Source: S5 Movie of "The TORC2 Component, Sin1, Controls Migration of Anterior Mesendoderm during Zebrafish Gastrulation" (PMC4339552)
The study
The authors use morpholinos against sin1, a component of the TORC2 kinase complex, in zebrafish embryos to ask whether TORC2 has a role in cell migration in vivo, focusing on the prechordal plate, the anterior-most axial mesoderm, during gastrulation.

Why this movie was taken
To look at protrusive activity of single cells. Donor cells carrying Lifeact-mCherry (labels actin filaments; shown in grey, apparently the only channel displayed) were transplanted from shield to shield into the prechordal plate of untreated Tg(-1.8gsc:GFP) hosts. Five panels are stacked, top to bottom, by donor treatment: control morpholino (Mo Ctl); sin1 morpholino (Mo Sin1); constitutively active PI3K (CA-PI3K); CA-PI3K plus sin1 morpholino; constitutively active Rac1 (labelled RacV12) plus sin1 morpholino. The printed clock runs from 0 to 42 min over 22 frames, about 2 min apart. No scale bar is seen, and the direction of the animal pole in the panels is not stated.

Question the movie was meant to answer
How often, and in which directions, do the labelled cells put out cytoplasmic extensions under each treatment?

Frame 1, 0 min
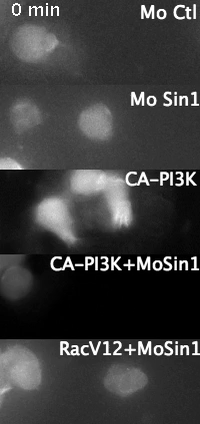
The prechordal plate is a cohesive group of mesendoderm cells that leads the axial mesoderm from the shield toward the animal pole. From other work, its cells migrate using actin-driven protrusions oriented mostly along the direction of travel (PMC6365057), and they need E-cadherin contacts with their neighbours to orient them. In many cells PI3K makes PIP3 at the membrane, TORC2 acts in the same signalling network, and Rac1 drives the branched actin that pushes the membrane out. Here sin1 knockdown should impair TORC2 in donor cells only, surrounded by untreated host cells that are not visible in this channel, so a defect would be intrinsic to the donor cell. Active PI3K and active Rac1 then test whether either can restore protrusion without Sin1.

At the start, the control cell has a rounded body with one short, pointed, Lifeact-rich extension. The sin1-depleted cells are rounded, with no clear extension. Two of the three CA-PI3K cells are elongated: one tapers to a point, and the other ends in several parallel actin-rich ribs, probably bundles within a broad protrusion; the third is rounder. With sin1 also depleted, the CA-PI3K cell is smooth and round. The free RacV12 cell is oval and slightly irregular, and a clustered cell just entering view has a bright, pointed tip. One instant cannot give frequency or direction.

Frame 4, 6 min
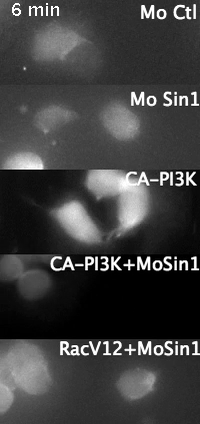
The control cell builds and remodels one actin-rich protrusion on the same side: it broadens and lengthens by 4 min, then thins to a point by 6 min as the cell shifts that way. This looks like sustained polarity. Sin1-depleted cells are not inert: one becomes tapered with a faint point, and its neighbour turns briefly angular, then rounds up, so some weak shape change persists without normal Sin1 levels.

CA-PI3K cells protrude at several sites. The ribbed end reorganises into fine processes reaching toward the neighbouring donor cell, another cell forms a spike, and a thin filament extends behind the first, probably a protrusion or a retraction fibre. With sin1 depleted, the CA-PI3K cell stays smooth yet shifts as far as the others, so it is probably carried by host tissue, although stage drift is possible. RacV12 cells, in contrast, form transient spikes and an actin-rich edge, consistent with Rac1 acting downstream of, or parallel to, TORC2.

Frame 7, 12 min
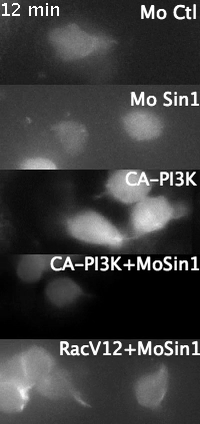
The control cell keeps its polarity: its protrusion is short and forked at 8 min, lengthens to a long, actin-tipped process by 10 min, then fades while still pointing forward along the cell's drift. Sin1-depleted cells assemble some cortical actin, including a transient bright edge at 10 min, but it does not become a long extension, so the defect may lie in turning actin assembly into protrusion.

CA-PI3K cells stay active at several sites. The tapered cell grows its own actin ribs where it meets its neighbour at 8 min, condenses them into a dense focus at 10 min, then keeps a thin strand to that neighbour. The neighbour, which carried the ribs at the start, withdraws its process and pushes out a broad lobe on the opposite side, while a third cell extends a fine filament.

The CA-PI3K cell lacking Sin1 now forms a point and a thin extension, aimed along its drift. Active PI3K may retain some output, or knockdown may be incomplete. A RacV12 cell sustains a long, actin-tipped process from 8 min, and the free RacV12 cell keeps remaking small spikes and an actin-rich edge, strengthening the case for rescue.

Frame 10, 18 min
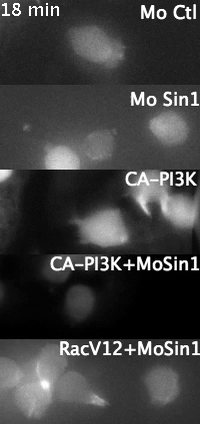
PI3K-active cells now change where they protrude within minutes. One keeps its thin filament at 14 min while a stub forms at another site, loses the filament and gathers actin in the stub by 16 min, and by 18 min has two dense prongs, one beside its neighbour and one reaching into the gap. The first cell loses its strand to that neighbour by 16 min and rounds up, then sprouts short spikes on the side away from its drift, and its advance slows as it does so. Such switching suggests active PI3K drives actin assembly without one stable front, whereas the control cell shortens its process but rebuilds a blunt, ruffled edge on the same side.

Without Sin1, a brief actin-rich corner at 14 min again fails to extend. The CA-PI3K cell lacking Sin1 loses its point by 16 min and stays smooth, so its PI3K-driven protrusion was short-lived.

One RacV12 cell keeps its process, which broadens into a split, actin-rich tip. The free cell stretches a thin spike sideways to its drift at 14 min and withdraws it by 16 min. Actin also condenses where clustered cells meet, so probably local cues or contacts still confine actin assembly despite constitutive Rac1.

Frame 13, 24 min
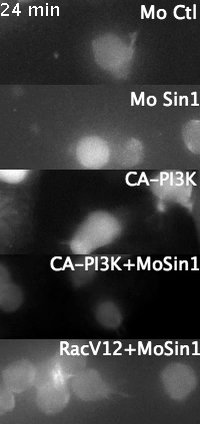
The central CA-PI3K cell reverses its polarity and stops travelling with the others. It consolidates its short spikes into a single actin-tipped arm that points away from the drift and thickens into a lobe reaching the panel edge. From 16 to 20 min its body stays put, and by 24 min both body and leading edge have slipped back by up to about a quarter of a cell diameter, while the CA-PI3K cell ahead keeps advancing. Active PI3K can thus sustain a front for minutes but probably does not orient it, and a misdirected front may hold a cell back. Its neighbour's prongs thin and shorten to stubs.

The control cell's front splits into two extensions by 20 min. One stays a broad lobe; the other becomes a thin, actin-tipped process that bends sideways by 22 min and remains at 24 min. Its polarity thus holds to one half of the cell, with a wandering tip.

Sin1-depleted cells again form only small points, an actin-rich corner at 20 min and a short cortical arc at 22 min, without a long extension.

The CA-PI3K cell lacking Sin1 protrudes again: a point along the drift at 20 min becomes thin filaments that swing toward its side by 22–24 min. Its protrusion is thus recurrent, with a shifting direction.

The RacV12 process thins to a faint filament, while the free cell stays rounded. Clustered cells keep their actin focus, so constitutive Rac1 does not make every cell protrude continuously.

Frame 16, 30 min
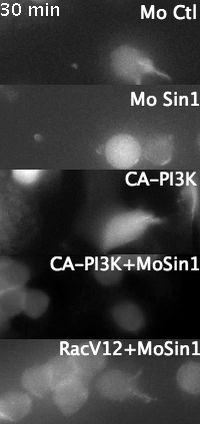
The central CA-PI3K cell flips polarity again and starts travelling. Its actin-tipped arm gives way to a tapered tail while the opposite end grows a blunt finger at 26 min, then a thin filament, then an actin-ribbed point at 30 min. As the new front forms, the cell moves on by more than half its length, at least as fast as before its stall. Its movement therefore changes together with the side that protrudes, although the order of cause and effect is not shown; the reversal itself still argues that active PI3K orients protrusion only weakly. The CA-PI3K cell lacking Sin1 loses its filaments and turns smooth again.

The control cell resolves its split front into one dominant protrusion. Its sideways process shrinks to a nub by 26 min. At 28 min the older lobe is an actin-rich streak running out at the panel edge, and a second bulge forms ahead of it. By 30 min that bulge has become a long, pointed process roughly along the drift, and only a stub of the lobe stays in view. Competition for shared actin regulators could explain this.

Sin1-depleted cells form bright cortical actin arcs by 30 min without extending there; a small protuberance beside one may be a bleb or a fragment.

The RacV12 process regrows as a fork with two diverging prongs on the same side, so constitutive Rac1 still permits a persistent front. The clustered cells' actin focus disperses into faint contact lines, so it was transient.

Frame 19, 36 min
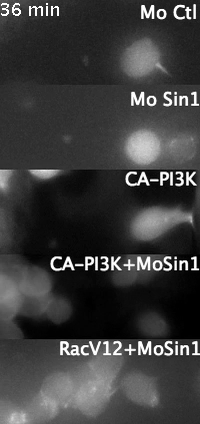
The CA-PI3K cell now commits to the front it formed after its reversal. Its point grows into a thick, actin-ribbed arm by 32 min, forks around a dense actin node by 34 min, and by 36 min tapers to a bright tip at the edge of view, so its full length is unknown. Its tail meanwhile rounds up. Active PI3K can thus sustain a large protrusion along the drift, although one episode does not show that PI3K orients it.

The control cell withdraws: its process thins from a broad base to a slender spike while the body rounds, yet the spike stays on the same side, as in its earlier cycles.

Sin1-depleted cells keep assembling actin briefly; one arc disappears and a spot lights the opposite side at 32 min, then fades, again without extending. The CA-PI3K cell lacking Sin1 stays smooth.

The RacV12 fork collapses into a compact actin focus, then a stub. Clustered cells regain actin foci and small spikes at their outer edge, so their actin assembly is recurrent.

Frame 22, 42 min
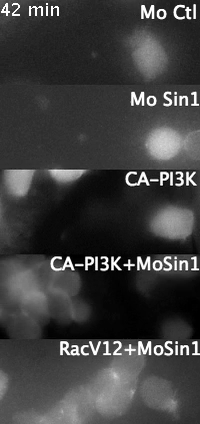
The control cell loses the front it had kept for over half an hour: its spike shrinks to a stub by 38 min, and by 40 min a ragged, ruffled protrusion has formed on roughly the opposite side from the spike, facing sideways and rearward to the drift, and blunter at 42 min. Its polarity is therefore a strong bias rather than fixed.

The Sin1-depleted cell makes only a small taper toward its neighbour at 40 min, then rounds up. The CA-PI3K arm shortens to a point, then a blunt end by 42 min, although the edge of view may cut it off. Another CA-PI3K cell briefly concentrates actin at its tip. With Sin1 depleted, the isolated CA-PI3K cell shows no extension, but one side now meets the panel edge, so a process there would be hidden; another cell of the same treatment tapers to a short point by 40 min, so the weak activity is not confined to one cell.

The RacV12 cell that carried the long process, now clear of the cluster, opens its actin focus into a tuft of short spikes on the same side. Overall, these few cells fit TORC2 promoting protrusion frequency, with active Rac1 bypassing its loss better than active PI3K; direction is less clear.

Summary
Prechordal plate cells extend actin-driven protrusions as the group moves; here single donor cells reveal their own activity among unseen, untreated hosts. The control cell repeatedly built, split, withdrew and rebuilt an actin-rich front on the side facing its drift (0–36 min; long process at 30 min), then lost it and formed a ragged protrusion on roughly the opposite side by 40–42 min. Sin1-depleted cells stayed mostly round, making small points and brief cortical actin (10, 22 and 30 min) but no long extension. CA-PI3K cells protruded from several sites; one built an arm against the drift, stalled from 16 to 24 min, then reversed its front and moved on. With Sin1 also depleted, the followed CA-PI3K cell was mostly smooth, with thin extensions at 10–14 and 20–24 min. RacV12 cells lacking Sin1 regained long processes (12 min), forks (30 min) and a spike tuft (42 min). This fits TORC2 helping convert upstream signals, including PI3K, into protrusion, with Rac1 acting downstream or in parallel. In breast cancer cells lacking the TORC2 subunit Rictor, active Rac1 likewise restores motility (PMC5493112).

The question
Partly answered. Frequency differs clearly in these few cells: control and CA-PI3K cells protruded almost continuously, Sin1-depleted cells rarely and weakly, and the followed CA-PI3K plus Sin1-depleted cell in about 6 of 22 frames. One RacV12 plus Sin1-depleted cell kept a process, or its stub, from 8 min to the end, whereas the free one became smooth after 14 min. Direction is less certain. The control cell favoured its drift direction until about 36 min; CA-PI3K cells were more variable (24 versus 30 min); the main RacV12 process stayed within about 45° of the drift, but the free RacV12 cell once protruded sideways (14 min). The CA-PI3K cell lacking Sin1 pointed along the drift at 12 min and toward its side at 22 min. Sin1-depleted cells made too few extensions to judge. The animal pole is unmarked, panel edges cut some processes and cell numbers are small, so rates and angles need many more cells.

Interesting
1. Round, Sin1-depleted cells, with or without CA-PI3K, were displaced at least as far as the control cell, and bright specks in the control and Sin1 panels moved at a similar pace to the cells late in the movie. Host tissue probably carries them; moderate confidence, because stage drift is not excluded. In the study's whole-embryo movie the morphant plate advances only about 0.6 times as far as the control's (one embryo each), so the host may mask a defect. Test: track donors against labelled host nuclei, and transplant whole Sin1-depleted plates.

2. A CA-PI3K cell stalled while its front pointed backward and advanced again once the front had flipped (16–34 min), while another donor ahead kept moving. Stage drift cannot stop one cell alone, so donors may be partly active movers, or this one was briefly held by a local attachment. Moderate confidence in the stall, low in the cause. Test: place a local photoactivatable Rac1 front at the rear of single donors and measure their speed relative to host nuclei.

3. Sin1-depleted cells formed cortical actin arcs without extending there (30 min), whereas a RacV12 cell kept its process on one side and clustered cells gathered actin near their contacts (12 and 24 min). Loss of TORC2 may uncouple actin assembly from membrane advance, and adhesion may confine actin even when Rac1 is constitutively active. Low to moderate confidence, since some arcs could be contact actin or out-of-focus edges. Test: image Arp2/3, E-cadherin and a Rac1 activity sensor together, compare isolated with clustered donors, and add sin1 RNA that resists the morpholino.

